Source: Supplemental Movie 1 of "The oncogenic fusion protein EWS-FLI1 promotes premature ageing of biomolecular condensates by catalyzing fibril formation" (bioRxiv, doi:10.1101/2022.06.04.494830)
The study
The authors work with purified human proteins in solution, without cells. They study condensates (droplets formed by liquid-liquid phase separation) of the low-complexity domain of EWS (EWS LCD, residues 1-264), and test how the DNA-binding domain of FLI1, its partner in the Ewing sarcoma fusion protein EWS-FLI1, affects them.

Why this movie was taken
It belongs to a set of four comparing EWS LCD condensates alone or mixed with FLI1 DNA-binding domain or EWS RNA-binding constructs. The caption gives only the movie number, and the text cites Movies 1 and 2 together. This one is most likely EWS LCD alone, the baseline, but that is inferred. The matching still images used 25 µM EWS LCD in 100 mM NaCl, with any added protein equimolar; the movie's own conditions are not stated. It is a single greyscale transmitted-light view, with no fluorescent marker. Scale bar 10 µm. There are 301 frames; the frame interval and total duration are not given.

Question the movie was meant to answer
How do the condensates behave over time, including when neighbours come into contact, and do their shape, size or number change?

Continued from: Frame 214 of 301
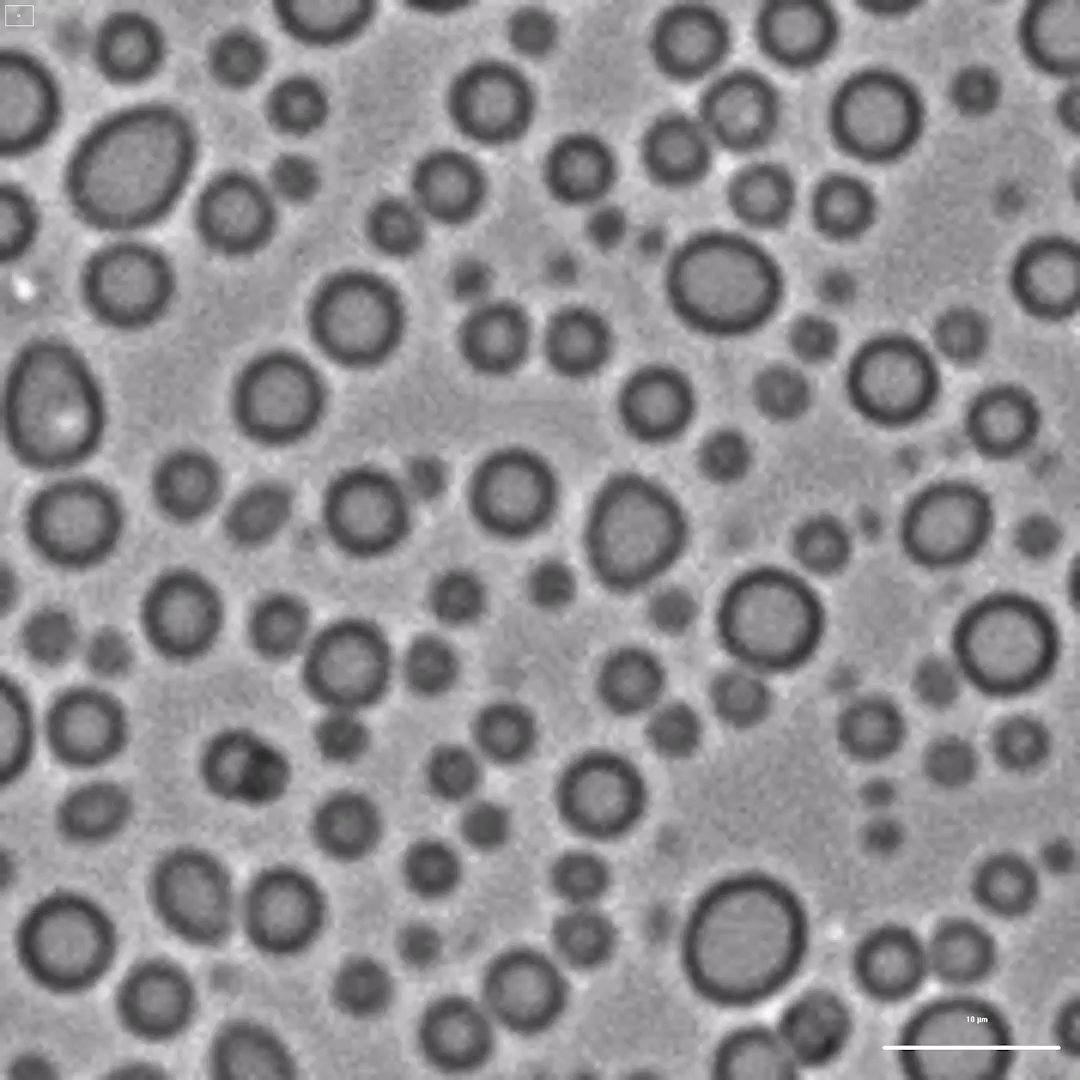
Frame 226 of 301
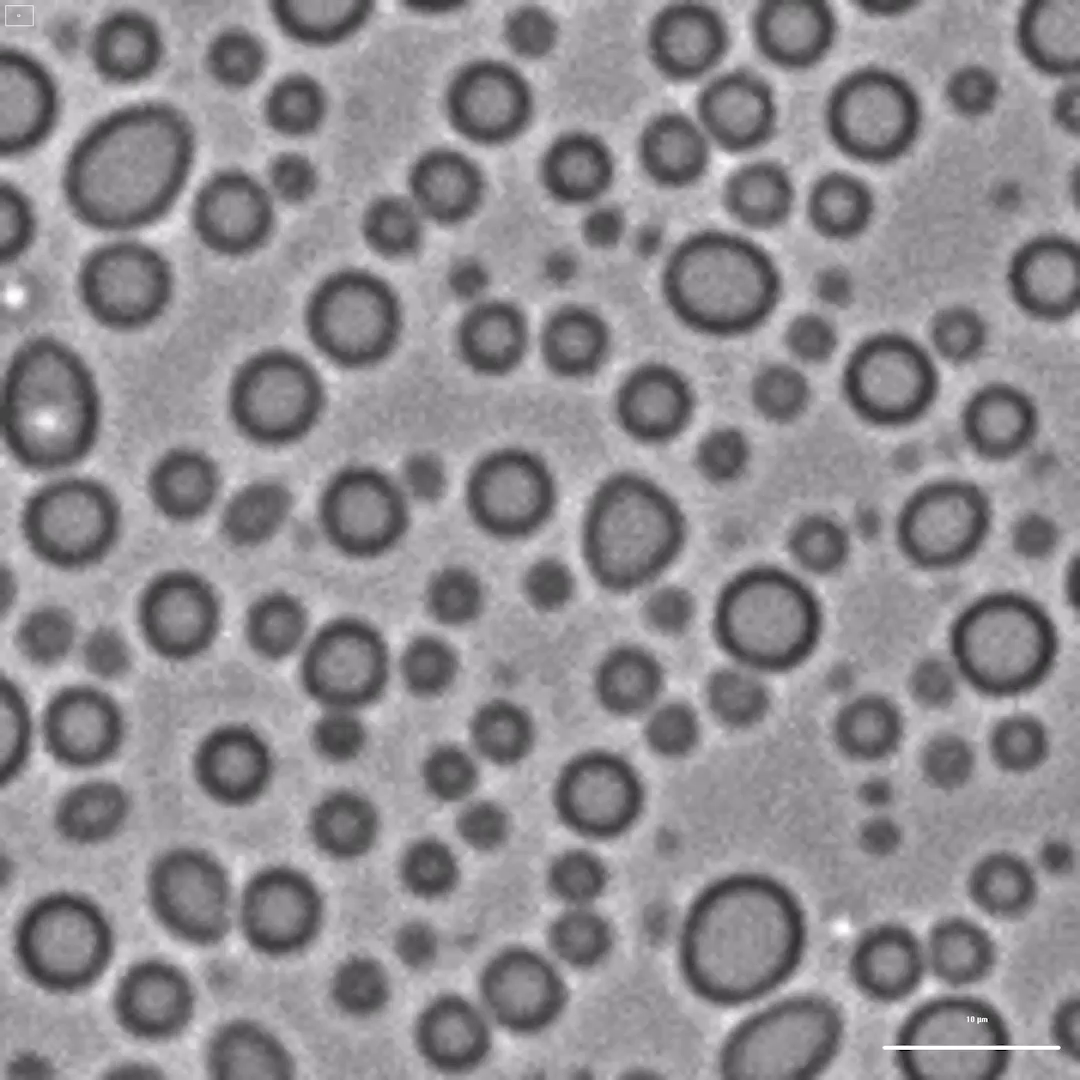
The EWS condensates finally join at both long-stacked sites, and settled neighbours fuse too. At the lower edge, the two adjacent droplets stay separate with the mobile body near their junction until frame 221, form a waisted dumbbell in frame 222, and are a smooth oval by frame 223. The body vanishes at the same moment, so it probably joined both and bridged them, although it could have been absorbed separately.

The product smooths quickly along the line joining its parents, then stops short of a sphere. Probably both footprints remain pinned to the glass, halting surface-tension-driven rounding. This revises my first contrast between adhesion and fusion: other ovals may also be pinned products of earlier mergers.

The isolated rider still projects from its host in frame 223; in frame 224 a single round droplet with an even rim and clear centre replaces them. The product is about 8% wider than the bare host was at the start, near 4.6 µm against 4.2 µm, as expected if a rider about 2.7 µm across added its volume. Escape would have left the host's old size, so fusion is well supported. The large oval's suspected rider remains unabsorbed, so joining still varies widely in delay.

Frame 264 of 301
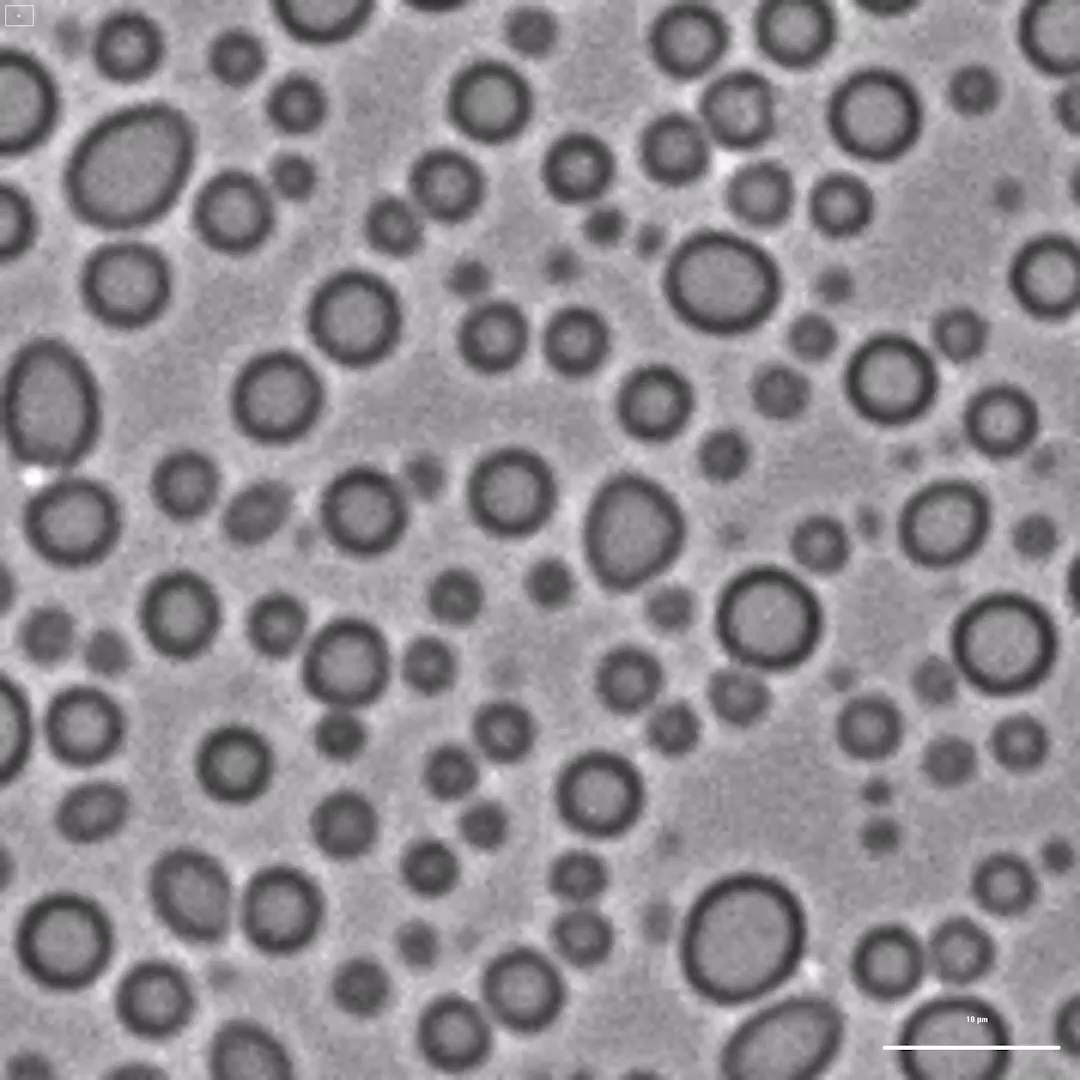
The EWS condensates show no clear new fusion here; instead, another long-stacked pair separates. On the large oval near the left border, the rider stays over the interior for about half the interval, slips to the lower rim while its bright spot dims, then shines in the gap below, beside the next droplet, and stays there. The oval is unchanged, so prolonged overlap did not commit them to joining, probably because an intact buffer film let the rider diffuse off. A non-protein particle would behave similarly.

The bright spot beside the largest lower droplet likewise shifts toward the gap between it and the adjacent oval. Such crevices may hold mobile droplets loosely.

The earlier products support the last reading. The isolated host stays round and even-rimmed at its new, larger size, with no returning rider, which makes fusion more convincing, and the elongated lower-edge product does not relax further, as expected if pinned. The upper-cluster droplet suspected of carrying a rider looks even for a time, then shows a nick in its rim again, so its rider may still be there.

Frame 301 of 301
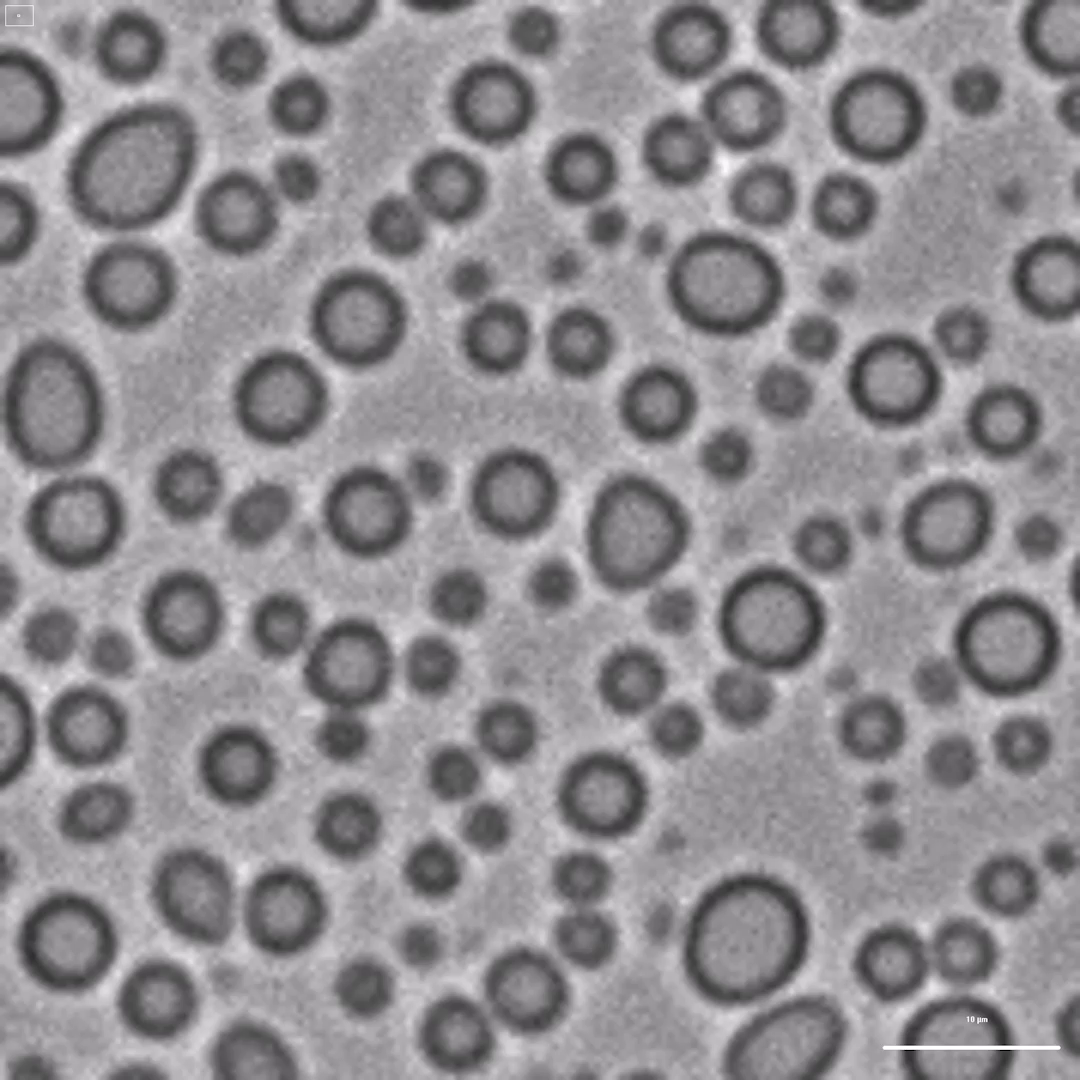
The EWS condensates end the movie much as they have behaved throughout: mobile droplets wander over settled ones, and no settled pair fuses. The body that left the large oval rounds the upper edge of the next droplet, then its bright spot crosses the rim and fades. That host's outline bulges and elongates before looking rounder again, with a pale patch inside. This probably means the rider has climbed on top, though absorption cannot be excluded so late. Crevices therefore hold these bodies only loosely.

The bright spot beside the largest lower droplet reaches the shoulder of the adjacent oval, nicks its outline and fades; soon after, the small round droplet opposite shows a similar nick in its facing rim. The body probably crossed between them rather than fusing. The uneven upper-cluster droplet carries a nick that shifts around its rim, then looks rounder at the end, which could be a rider aligning or merging.

Ovals, including the lower-edge product, stay unrelaxed, and small droplets keep their diameters on average to within about 1% of those near the start, so no ripening is evident. In this movie, coalescence is rare but rapid once it starts, so the condensates are liquid, with joining probably limited by film drainage and pinning.

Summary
EWS low-complexity chains condense through weak, multivalent contacts driven mainly by tyrosine (PMC10634919). Without cell machinery, surface tension, Brownian motion and glass adhesion should govern the droplets. Phase separation was well advanced at frame 1, and most condensates then kept their place, size and outline. A few mobile droplets wandered among settled ones or apparently over them, often touching or overlapping without joining.

Fusions were scattered: one between frames 2 and 3, one between 139 and 140, and one between 179 and 180. Two more sites joined almost together: at frame 222 two settled droplets at the field's lower edge merged, probably bridged by a mobile third, and at frame 224 an isolated host absorbed its long-standing rider, widening by about 8%. Most products were round or nearly round one frame after the parents were last seen apart. The lower-edge product stopped as an oval and stayed so to frame 301, probably pinned. Other ovals also persisted, and small droplets kept their diameters to within about 1% on average.

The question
The movie answers the question partly. The condensates behave as liquids: some neighbours coalesce, and each clear fusion lowers the number and enlarges the product (frames 2–3, 139–140, 179–180, 221–222 and 223–224). Contact alone is not enough, because most close neighbours remain separate and several overlapping pairs part again (frames 100, 148, 170 and 264). Outside fusion, size and shape hardly change.

The movie gives no fusion rate or relaxation time in seconds because the frame interval is unknown. A single focal view cannot always separate fusion from stacking. Of the three companion movies, Movie 2 shows irregular, beaded clusters, while Movies 3 and 4 show round droplets. That contrast fits this movie being a freely rounding baseline, but none of the compositions is stated, so this sample's identity as EWS alone is still inferred and any FLI1 effect cannot be read from here.

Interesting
First, apparent contact can last many frames before abrupt fusion. A buffer film or surface layer may delay joining; I am fairly confident of the delay, less so of its cause. Fast confocal z-stacks of two differently labelled droplet populations would distinguish true contact from stacking, and varying the salt would test electrostatic repulsion.

Second, the lower-edge product stops rounding although other products become round. Glass pinning is likely, but local hardening is possible. In other work, fresh EWS droplets recover almost fully within a minute in FRAP (fluorescence recovery after photobleaching) and recover incompletely after 24–72 hours (PMC10634919). Passivated glass, side views and FRAP would separate the two: pinned ovals should round on passivated glass, while hardened ones should stay oval and recover slowly.

Third, small droplets persist beside large ones without visible Ostwald ripening. Exchange through the dilute phase may be slow, wetting may flatten the droplets and reduce curvature differences, or the movie may be too short. I am fairly sure of the observation and unsure of its meaning. Longer timed recordings of droplet volumes, with the dilute-phase concentration measured, would test this.

